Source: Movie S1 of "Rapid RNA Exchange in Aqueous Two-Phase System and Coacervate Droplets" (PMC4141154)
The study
The authors ask whether membrane-free droplets, proposed as protocell models, can hold RNA. They use fluorescence recovery after photobleaching (FRAP) on aqueous two-phase systems and coacervates, and compare these with fatty acid vesicles. No cells are present.

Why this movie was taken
It is the representative FRAP recording for the 16% w/v dextran (9-11 kDa)/10% w/v PEG (8 kDa) system, in 50 mM Tris pH 8 and 100 mM NaCl at room temperature. Green is 5 µM RNA 15-mer labelled with 6-FAM; RNA is known to partition into the dextran-rich phase, and the surrounding bulk is PEG-rich. A small region containing one whole droplet, given as 25 µm in diameter, was bleached with a 488 nm laser. Single-panel confocal movie, 250 frames; the printed clock runs from 0 to 1289 s, about 5 s per frame. The paper does not say exactly how clock zero relates to the bleach. Scale bar 100 µm.

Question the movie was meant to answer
Does the fluorescence of a bleached droplet change over time, and if so, how much and how fast, compared with unbleached droplets in the same field?

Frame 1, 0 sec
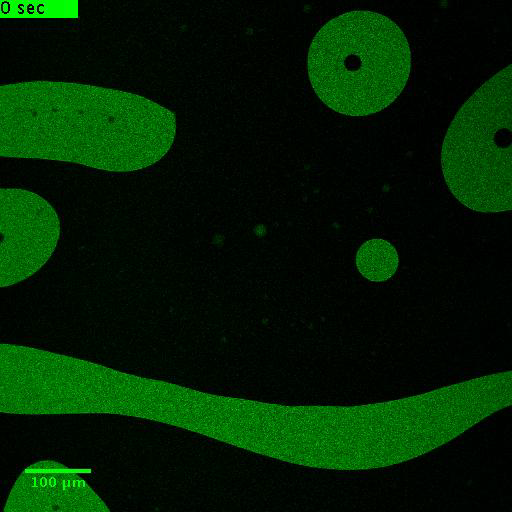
This is a cell-free mixture in which dextran and PEG have separated into two water-rich phases. The fluorescein-tagged RNA 15-mer concentrates in the dextran-rich phase, which therefore shines against a nearly dark PEG-rich bulk. No membrane holds the RNA in: at equilibrium, strands should cross the interface in both directions at equal rates, so a steady concentration can hide constant turnover. Bleaching destroys the dye's fluorescence but should leave the RNA largely in place. Because a whole droplet is bleached, mixing inside it cannot restore its total signal; recovery would require unbleached RNA to enter from outside, or fusion with another droplet.

At clock zero, RNA fills each large dextran domain almost evenly, with sharp borders. The phases are far from fully separated: a long strand and blunt-ended bodies have not rounded into spheres. Interfacial tension in dextran/PEG systems is very low, typically 1-100 µN/m (PMC6465328), so the drive to round up is weak, and wetting of the glass may also hold these shapes; one frame cannot show whether they are still changing. The sharp dark holes are probably trapped PEG-rich inclusions, although one is close to the bleach size. The faint specks are probably tiny dextran droplets, many partly out of the focal plane. No droplet is identifiable as bleached, so this frame cannot settle whether it precedes the bleach. The large domains are potential RNA reservoirs and unbleached references.

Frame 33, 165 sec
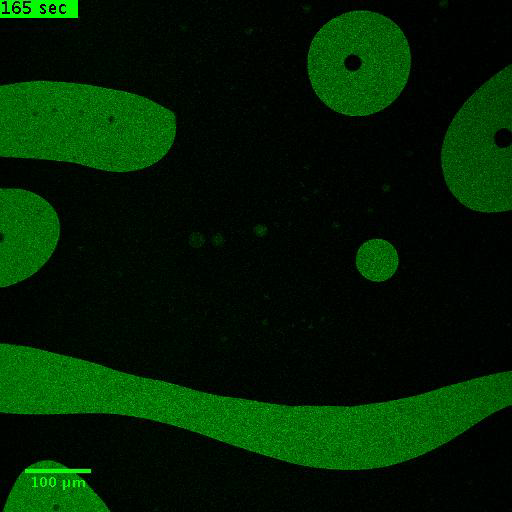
RNA is entering a droplet that was dark at clock zero. Beside the pair of faint small droplets, a third, about 25 µm across, emerges in place: barely detectable by 25 s, clearer by 56-82 s, and by 165 s nearly as bright as its nearest neighbour, though only about a quarter as bright as the unbleached droplet about 65 µm across. Its size matches the bleach region, so it is almost certainly the bleached droplet. Its rise starts from almost nothing, so clock zero probably falls within a frame or two after the bleach.

It neither moves nor fuses, so intact labelled strands are probably diffusing through the PEG-rich bulk and partitioning into the dextran while bleached strands leave. It fills from the start across its full width, without a bright rim. Slow drift into focus could also brighten it, but its fixed outline and the absence of a comparable rise in the large domains argue against that.

The nearest neighbour, about 17 µm across, also brightens by roughly a quarter without changing size. Light spilling from the bleach may have dimmed it, so that it is refilling too; a small focus shift is the alternative. The farther small neighbour fades slightly, and the large domains lose only about 2%.

The dark holes persist unchanged, supporting PEG inclusions rather than bleach spots. The large domains barely change shape, so any coarsening is slow relative to RNA exchange.

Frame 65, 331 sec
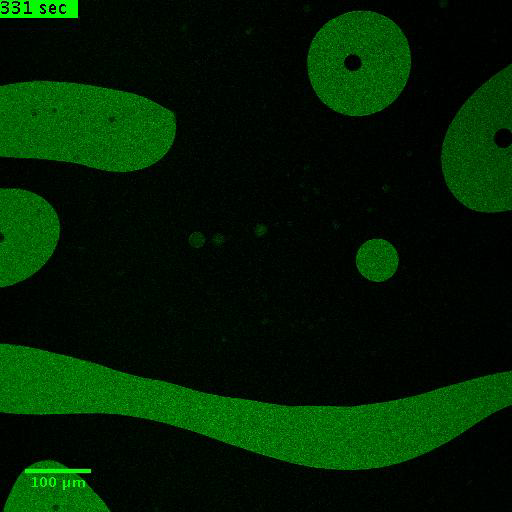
RNA is still entering the bleached droplet briskly. Between 165 and 331 s its signal above the bulk grows by about half again, a gain a little over half as large as in the first 165 s. The pace is slowing, as expected when intact strands replace bleached ones and fewer bleached strands remain to exchange, but the droplet is not near balance. It fills without a bright rim, so mixing inside is probably faster than supply through the RNA-poor PEG phase.

By 331 s it outshines its nearest neighbour. That neighbour is smaller and blurred, probably with little depth in the focal plane, so passing it does not mean full recovery. The 65 µm droplet is the better reference, and the bleached droplet reaches only about 40% of its brightness.

The large unbleached domains have lost about 4-6% of their signal since clock zero, and many specks in the bulk fade while staying in place. Repeated scanning probably destroys some dye, and slow focus drift may add to this in the specks. The large volume of the domains makes RNA loss to one small droplet an unlikely cause. The bleached droplet gains against this general loss, and no fusion is visible.

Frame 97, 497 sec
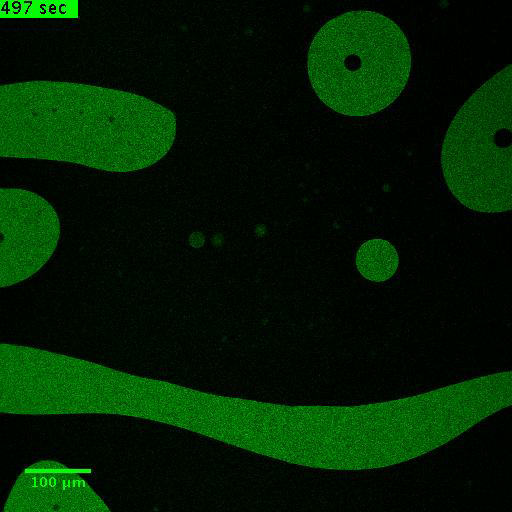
RNA continues to enter the bleached droplet, more slowly than before. Averaged over neighbouring frames, its signal above the bulk rises by about 15% between 331 and 497 s. The step is easy to miss between two single frames, but the trend is clear across the interval. Net influx therefore persists: the droplet still holds a smaller share of intact strands than its surroundings, and exchange has not reached balance.

The droplet now outshines both small neighbours and reaches nearly half the brightness of the unbleached 65 µm droplet. Its remaining deficit is probably part unreplaced bleached RNA and part limited depth in the focal plane; without a pre-bleach image the two cannot be separated.

The large dextran domains keep dimming slowly and are now about 6-8% below clock zero, most simply from dye lost to repeated scanning. Such loss would act on the bleached droplet too, so its visible rise understates how much intact RNA has arrived. Droplets and domains keep their outlines and positions, with no fusion visible, so RNA redistributes much faster than the phases coarsen.

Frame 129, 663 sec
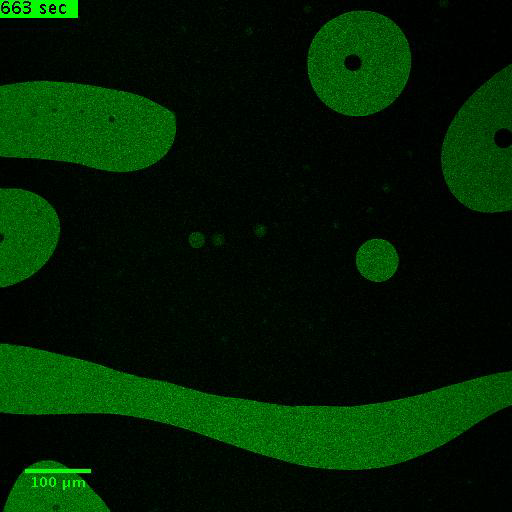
RNA keeps accumulating in the bleached droplet. Its signal above the bulk rises by about 16% from 497 to 663 s, as large a step as in the preceding interval, so net influx has not yet faded away. The droplet keeps its size, position and even filling, again without fusion, which supports continued exchange through the PEG-rich bulk rather than growth of the droplet.

The unbleached domains move the other way, and are now about 8-11% dimmer than at clock zero. A field-wide brightening therefore cannot explain the droplet's gain. Measured against the 65 µm droplet, which shares the general loss, it has climbed from nearly half to almost three-fifths of the reference brightness.

Within the blunt-ended dextran body the tiny dark inclusions flicker between frames but show no lasting change in contrast, so these probable PEG-rich pockets persist. The larger domains hold their outlines, so coarsening remains too slow to account for the droplet's recovery.

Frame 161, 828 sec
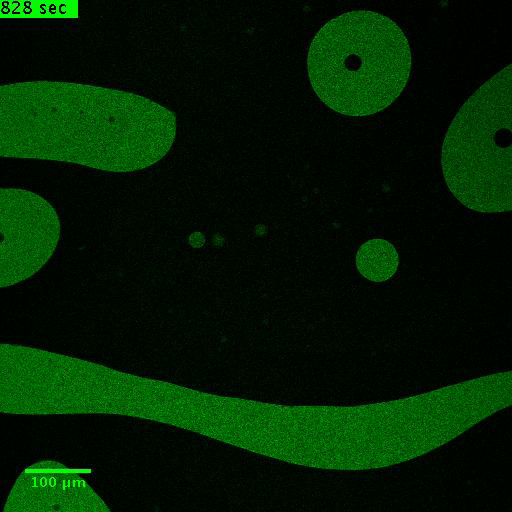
RNA is still entering the bleached droplet on balance: its signal above the bulk rises by about 10% from 663 to 828 s, although single frames vary enough to hide this. The approach to balance is gradual, so many bleached strands left within the first few minutes while others are still being replaced after 13 minutes. A trapped pool is not needed to explain such a tail, because each bleached strand that leaves must be replaced through the RNA-poor PEG phase and the net gain shrinks as fewer remain.

The droplet is now clearly brighter than both smaller neighbours and has reached nearly two-thirds of the brightness of the unbleached 65 µm droplet. The neighbours are blurred and fade toward their edges, which points to limited depth or partial focus in them; the same may limit the bleached droplet, and its absolute recovery cannot be judged without a pre-bleach image.

The dextran domains keep their outlines but are now about 10-13% dimmer than at clock zero, probably from repeated scanning. Specks in the PEG-rich bulk, probably tiny dextran droplets, stay in place while many slowly fade, and none is seen fusing with the bleached droplet.

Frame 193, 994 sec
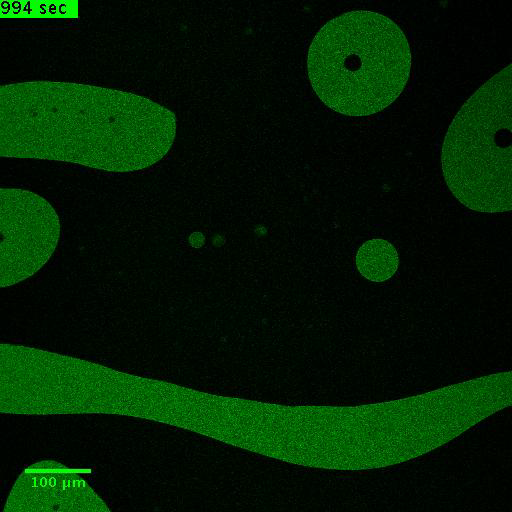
RNA exchange at the bleached droplet is nearing balance, but a small net influx continues: its signal above the bulk rises by about 6% from 828 to 994 s, visible only when frames are averaged. The large unbleached domains dim slightly over the same time, so relative to the 65 µm droplet it still gains, reaching about 70% of that brightness. It remains evenly filled.

The droplet also keeps its diameter beside much larger dextran domains, so it shows no visible ripening, in which small droplets lose polymer to large ones. Very low interfacial tension probably leaves little drive for that. RNA can therefore turn over while the droplet persists as a body, though the dextran is unlabelled and any balanced polymer exchange would be invisible.

The large domains keep their outlines and are about 11-15% dimmer than at clock zero. The tiny inclusions in the blunt-ended body vary in contrast without a steady trend, consistent with PEG-rich pockets near the edge of focus.

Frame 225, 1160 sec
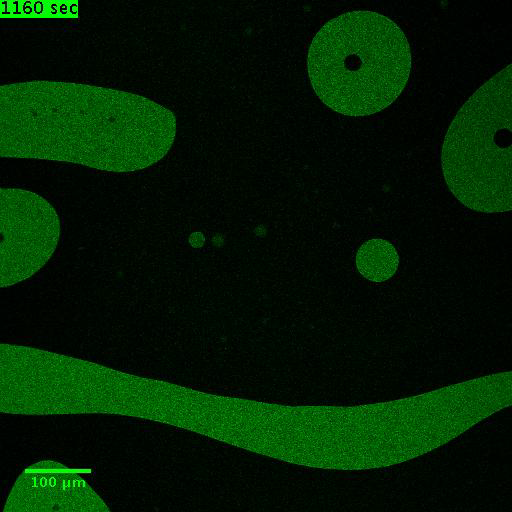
RNA in the bleached droplet is close to exchange balance. Its signal above the bulk rises only about 4% from 994 to 1160 s, while the large domains lose about 1% more, so a small net influx of intact strands probably continues beneath the noise of single frames. The droplet stays evenly filled, in place and about 25 µm across. Each interval has brought a smaller gain than the one before it since about 660 s, as expected when exchange runs toward balance.

The long timescale probably depends on partitioning as well as diffusion. Because the dextran concentrates RNA, many strands must arrive through the RNA-poor PEG phase to replace the bleached ones. In theory for condensates, when outside diffusion limits recovery, its time grows with the dense-to-dilute concentration ratio and with radius squared (PMC13645380), so a droplet of this size could refill over minutes without any barrier at its interface. The movie cannot separate these contributions.

The large unbleached domains keep their outlines but are now about 12-16% dimmer than at clock zero. The farther small neighbour has faded more, by about a third, and its fading continues here; drift from focus plus dye loss is more likely than loss of RNA to the bleached droplet.

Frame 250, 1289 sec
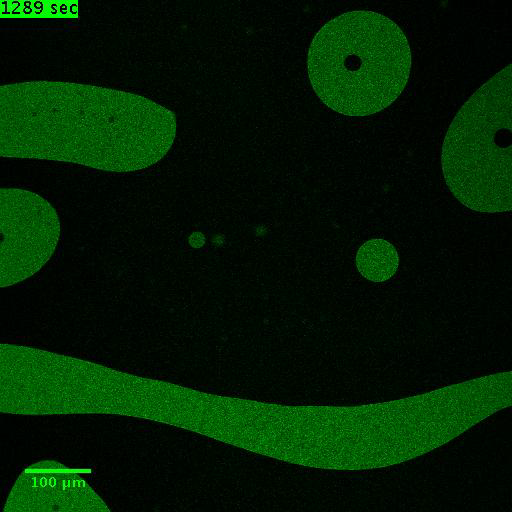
RNA in the bleached droplet is at or very near exchange balance as the recording ends: between 1160 and 1289 s any gain, about 2%, is within the noise. The droplet and the large dextran domains keep their outlines, without fusion. The unbleached domains finish about 13-18% dimmer than they began, so a slight remaining influx could be offset by dye loss from scanning.

Over the whole movie, the droplet makes half of its visible rise by about 4 minutes and nine-tenths by about 13 minutes, and levels off only near the end. It finishes at about three-quarters of the brightness of the unbleached 65 µm droplet. The simplest reading is that the dextran phase concentrates this RNA 15-mer without confining individual strands. For a protocell, that would mean droplets sharing a bulk phase swap short RNAs within minutes, making it hard for each to keep its own sequences. In a different, coacervate system, exchange likewise took about 1 minute for a 6-mer and 5 minutes for a 49-mer (PMC11338219), so longer RNAs may be slower here too. The recovered fraction still needs a pre-bleach reference.

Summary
Dextran and PEG separate into two watery phases, and the fluorescein-labelled RNA 15-mer concentrates in dextran without any membrane. Bleaching destroys dye in one droplet about 25 µm across. It is dark at clock zero, probably within a frame or two after the bleach, becomes barely detectable by 25 s, and nearly matches its nearest small neighbour by 165 s. It refills evenly, in place and without visible fusion. Intact strands therefore probably diffuse in through the RNA-poor PEG phase while bleached strands leave.

Recovery is one long, slowing rise. The droplet gains in every interval up to about 1160 s and levels off only near the end. Meanwhile the large unbleached domains dim by about 13-18%, most simply from repeated scanning, so the droplet rises against a general loss. The domains keep their shapes, so RNA moves between phases far faster than the phases coarsen.

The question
Yes, the bleached droplet recovers, from almost no signal above the bulk. Of its final visible rise, about 40% is present by 165 s, 60% by 331 s, 80% by 663 s and 95% by 994 s. Half is reached at about 230 s and 90% at about 780 s; a single exponential gives a time constant near 440 s. Correcting for the fading of the unbleached domains moves the half-rise to about 315 s and leaves a slow gain to at least 1160 s.

The unbleached large domains and the 65 µm droplet fade over the same time, so a field-wide brightening cannot explain the recovery. The droplet ends brighter than its small neighbours and at about three-quarters of the 65 µm droplet's brightness, up from about a quarter at 165 s. How complete this is remains unknown: no pre-bleach frame is identifiable, limited depth or focus may lower the droplet's signal, and display intensities may not be strictly proportional to RNA.

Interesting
First, recovery over minutes seems slow for a short RNA and a 25 µm droplet. Strong partitioning into dextran, and so scarce RNA in PEG, could limit supply. In theory for condensates, outside diffusion gives a time equal to the dense-to-dilute ratio times radius squared, divided by three times the diffusion coefficient (PMC13645380). A ratio of about 100 with diffusion near 10 µm² per second would fit here, but the movie measures neither. An interfacial barrier is less likely; I am moderately confident. Bleaching droplets of different sizes would help: recovery time should scale with radius squared if diffusion limits it, but with radius if the interface does.

Second, the two small neighbours behave oppositely. The nearest, about 17 µm across, brightens by almost half, mostly in the first few minutes and without changing size; the farther one fades by more than a third. The nearest was perhaps partly bleached by stray light and refilled, but focus drift is possible. Many bulk specks also fade in place by about 40%, more than the large domains, but those nearer the blunt-ended body barely change, which suggests uneven focus drift more than ripening. Confidence is low; pre-bleach frames and repeated z-stacks with labelled dextran would distinguish these.

Third, the long dextran strand neither breaks up nor rounds over about 21 minutes. That it persists is clear; the cause is a guess, perhaps wetting or pinning on glass combined with very low interfacial tension, typically 1-100 µN/m in such systems (PMC6465328). Imaging on differently coated glass, with z-sections, would test this.

